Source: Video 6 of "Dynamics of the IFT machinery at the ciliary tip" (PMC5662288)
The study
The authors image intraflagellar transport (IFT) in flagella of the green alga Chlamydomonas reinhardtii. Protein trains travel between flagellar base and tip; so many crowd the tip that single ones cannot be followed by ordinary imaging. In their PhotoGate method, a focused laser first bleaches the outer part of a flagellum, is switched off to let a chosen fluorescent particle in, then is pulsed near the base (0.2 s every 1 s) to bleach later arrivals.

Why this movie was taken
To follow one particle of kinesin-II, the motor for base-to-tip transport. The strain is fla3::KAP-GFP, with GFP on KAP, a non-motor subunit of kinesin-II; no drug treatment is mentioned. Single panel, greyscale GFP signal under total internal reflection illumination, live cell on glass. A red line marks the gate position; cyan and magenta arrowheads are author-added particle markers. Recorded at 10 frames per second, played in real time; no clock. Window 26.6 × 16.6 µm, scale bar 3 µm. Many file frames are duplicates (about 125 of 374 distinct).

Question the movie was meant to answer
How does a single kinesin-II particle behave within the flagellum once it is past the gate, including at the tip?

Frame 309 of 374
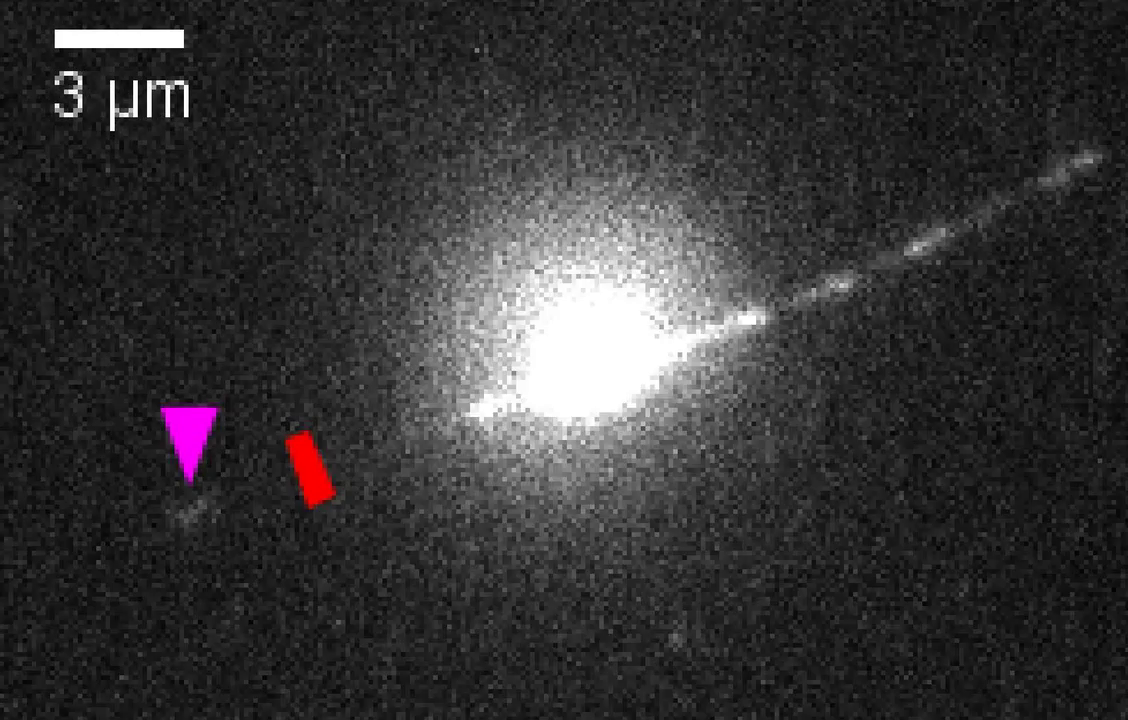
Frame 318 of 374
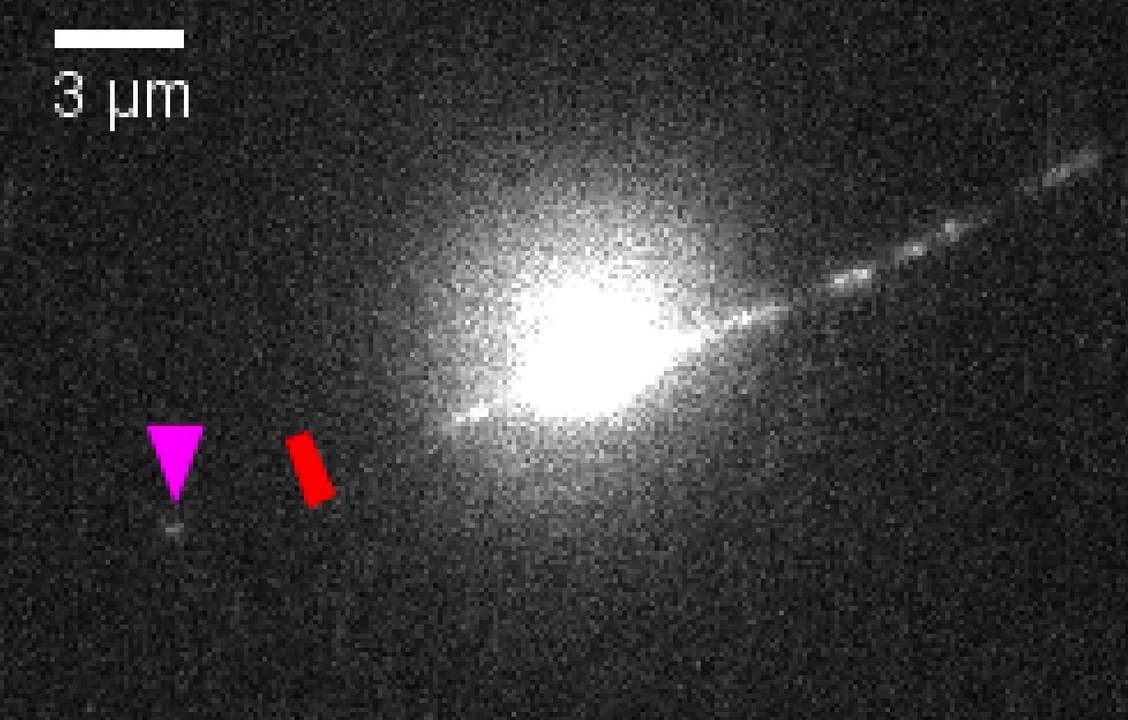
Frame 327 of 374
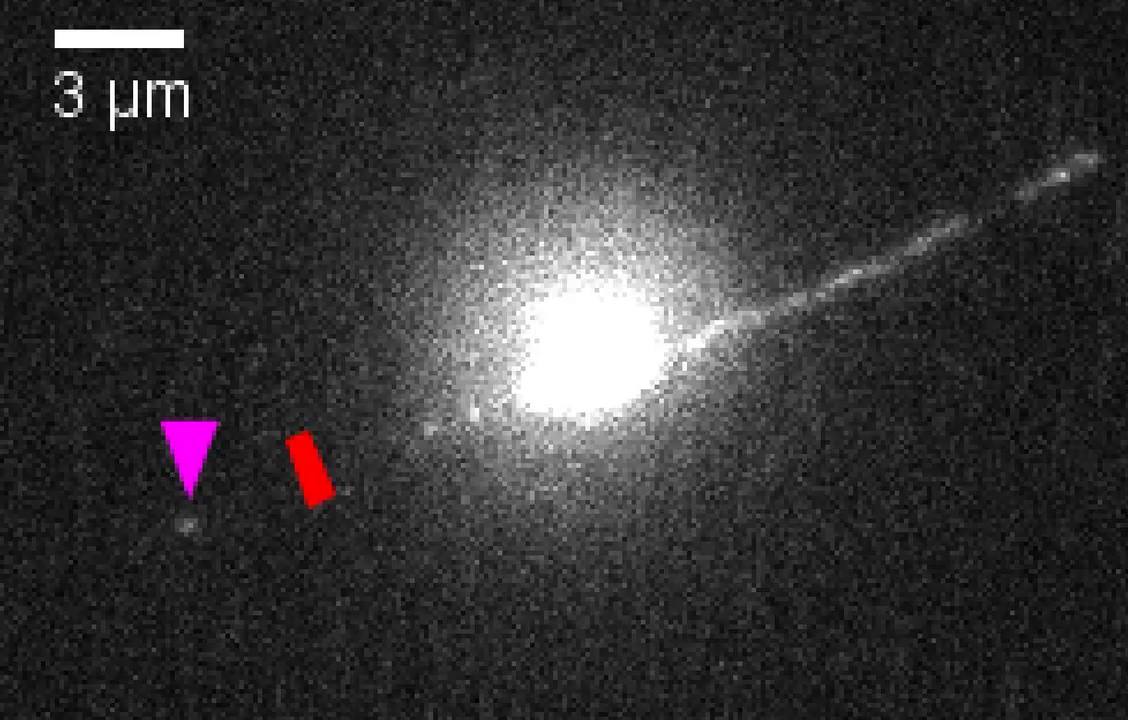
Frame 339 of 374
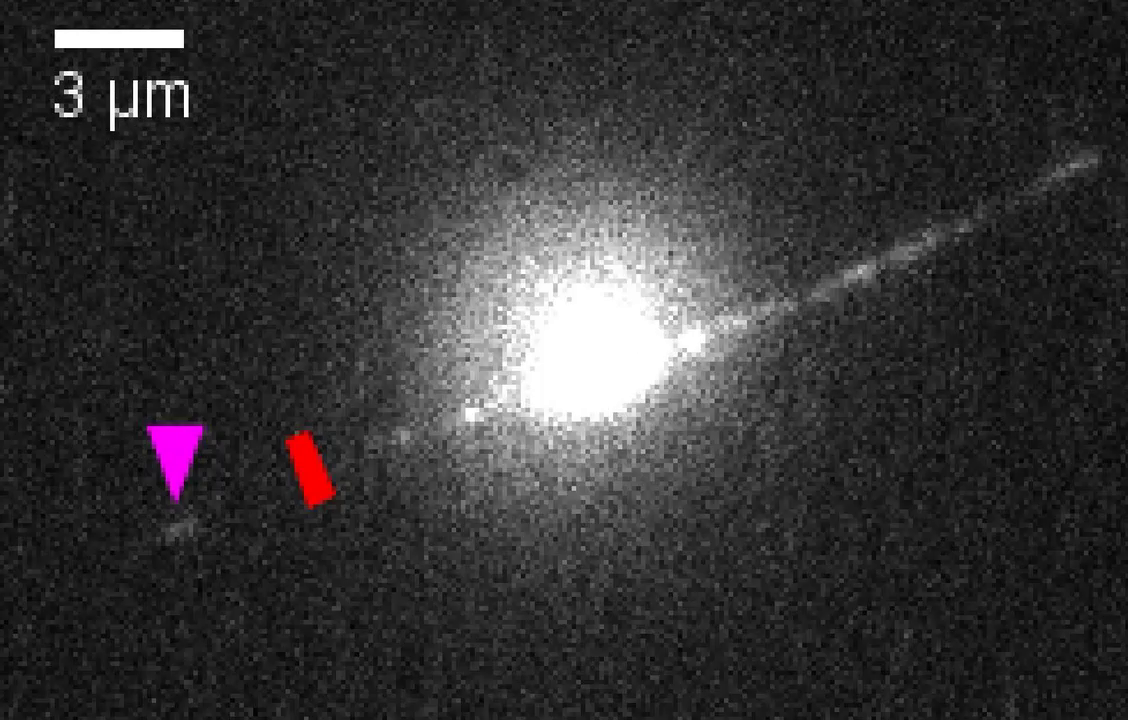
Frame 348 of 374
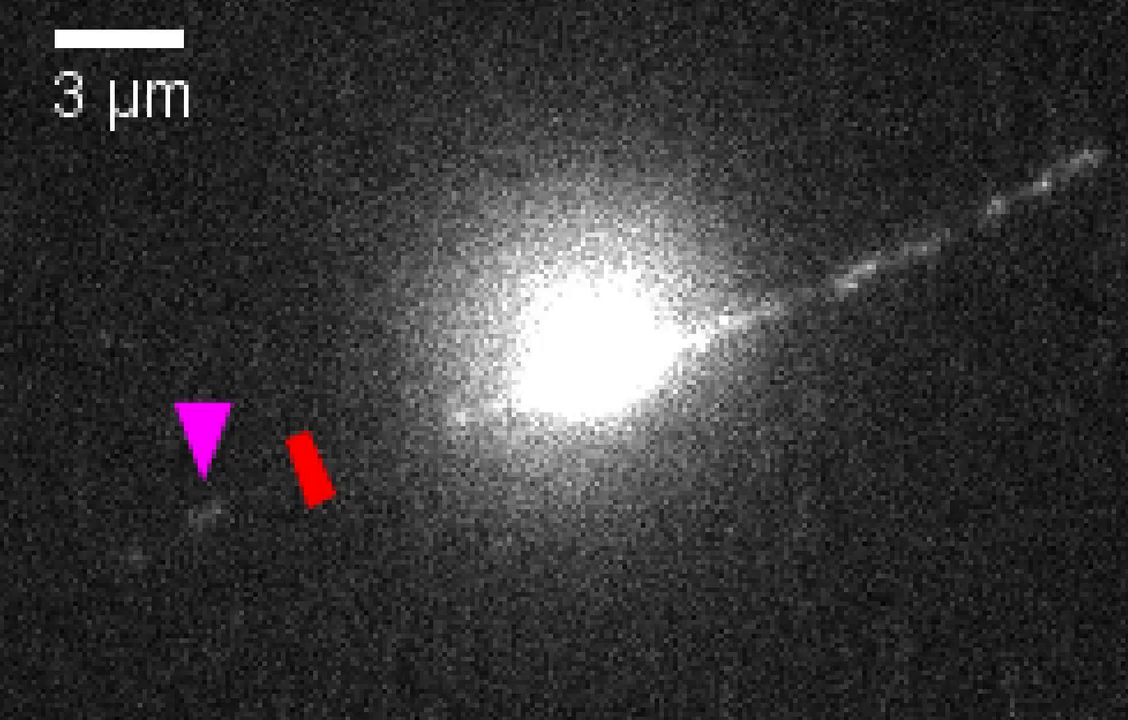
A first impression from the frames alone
Departed kinesin-II lingers in a narrow zone behind the tip instead of diffusing back. Seen: after leaving the stopping point, the marked signal reverses repeatedly but stays within about 1.4 µm for 2.4 s. In the sampled frames it mostly returns to a place roughly 1.3 µm behind the stopping point (308, 327, 339, 361, 372) and makes no net progress toward the gate. Established: diffusing motors are expected to spread with time, and a dynein-driven train should move steadily baseward. Inference: motors may rebind intermittently, be loosely tethered, or be hindered in the distal flagellum. This is one dim track, and the brightest of several groups may change identity.

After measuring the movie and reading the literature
Released kinesin lingers near the flagellar tip
After letting go at the flagellar tip, one motor-protein signal jittered within about one and a half micrometres for 2.4 seconds; slow random diffusion could explain this, but one track cannot rule out that something briefly held it back.

What could not be tested comes first. Deciding between plain diffusion and a holding mechanism needs many released particles followed beyond 0.7 s, near the tip and mid-flagellum. These movies give three usable signals, so the cause stays open.

What is seen: kinesin-II carries trains to the flagellar tip and lets go. In Video 6 the released KAP-GFP signal then stays 0.68-2.10 µm behind the stopping point for 2.4 s, mean 1.35 µm, SD 0.31. Following one spot could mislead, because second spots appear, so I also summed all signal. It remains in this zone, with nothing detectable from 2.1 to 3.9 µm. The lingering is real, in this one event. It is not a fixed address: the spot wanders to both ends of the zone.

Does it repeat? In Video 7 one of two followed signals lingers, centred at 2.17 µm, and the other travels beyond 4 µm. That makes 2 of 3 lingering signals in 2 movies, and 2 of 10 linking settings do not reproduce the Video 7 one.

Could plain diffusion do this? Possibly. The first steps match the paper's averages. The slope of its MSD plot, not half of it, is about 1.68 µm²/s, so the usual one-dimensional formula would give about 0.84; this is my inference. At 0.84, 19% of simulated runs stay as narrow in range, and 54% of 5.8 s tracks contain such a window. Against this, the exact last window is as tight in only 6% of runs at 0.84 and 1% at 1.68, the MSD is unusually flat (9% for one particle), and the paper's photobleaching recovery in 13 cells gives 1.8. Mixtures of particles make a flat MSD common but almost never this narrow, and the paper finds that most trains release a single particle. I put plain diffusion at about 65% and a real restriction at about 20%.

The event is already in print: Fig 3f is this movie's kymograph, and Fig 3i-j shows another particle within a 2 µm stretch for about 4 s. The authors call the motion diffusion, with a linear MSD to 0.7 s in 27 tracks. The nearest related paper opened reports subdiffusion of the channel OCR-2 at the C. elegans ciliary tip.

Verdict: observation confirmed and already plotted; mechanism untested. What remains is a weak hint of sub-linear spreading and a possible factor of two in the plotted diffusion constant.

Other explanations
(1) Transient rebinding, loose tethering or hindered distal zone, about 20%. For: flat MSD, rarity figures above, no signal beyond 2.1 µm. Against: 1 of 3 signals escaped, the 2 lingering ones have different centres, and the paper's pooled MSD is linear to 0.7 s (n = 27). (2) Identity switching among several particles, about 10%. For: second spots; flat MSD in 27-33% of 2-3 particle runs at D = 0.84. Against: those runs have SD <=0.32 in only 0.3-0.5%; the summed signal stays in the zone; Fig 3-supp 1a shows most of 195 trains (about 170-175, read by eye) releasing one particle. (3) Selection of long-lasting examples, or gate light removing far travellers: about 5% as sole cause, untested. (4) Camera pattern: rejected. (5) Dynein return: no baseward progress in this window.

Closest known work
PMC5662288 (opened, passages and Methods): the same trace, plotted and called diffusion; lingering not discussed. PMC9300729 (opened, passages): OCR-2 in C. elegans cilia moves by normal diffusion in the proximal segment but subdiffusively at the tip; same idea, but a membrane channel in another organism. PMC5662283 (opened, passages): commentary, kinesin-II returns by diffusion. PMC3786890 (not opened, abstract only): kinesin-1 recycling by diffusion in neurons. Left as new: only the unproved hint that released kinesin-II spreads sub-linearly near the tip. Eight searches found no paper on this.

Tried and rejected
Camera streaks (subtracted; track survives). A fixed holding position (1.35 against 2.17 µm). Identity switching as the whole cause. Sensitivity: dropping peaks below 25 leaves 16 positions and makes the track narrower, 0.68-1.53 µm, SD 0.23, so the flatness is not caused by dim frames, though this filter may favour slow frames. Video 7 linking gates 0.6 to unlimited: mostly similar, 2 of 10 not. Videos 8 and 9 not opened; D from recovery not re-measured. My earlier verdict 'not supported' is changed to 'cannot tell' after a check.

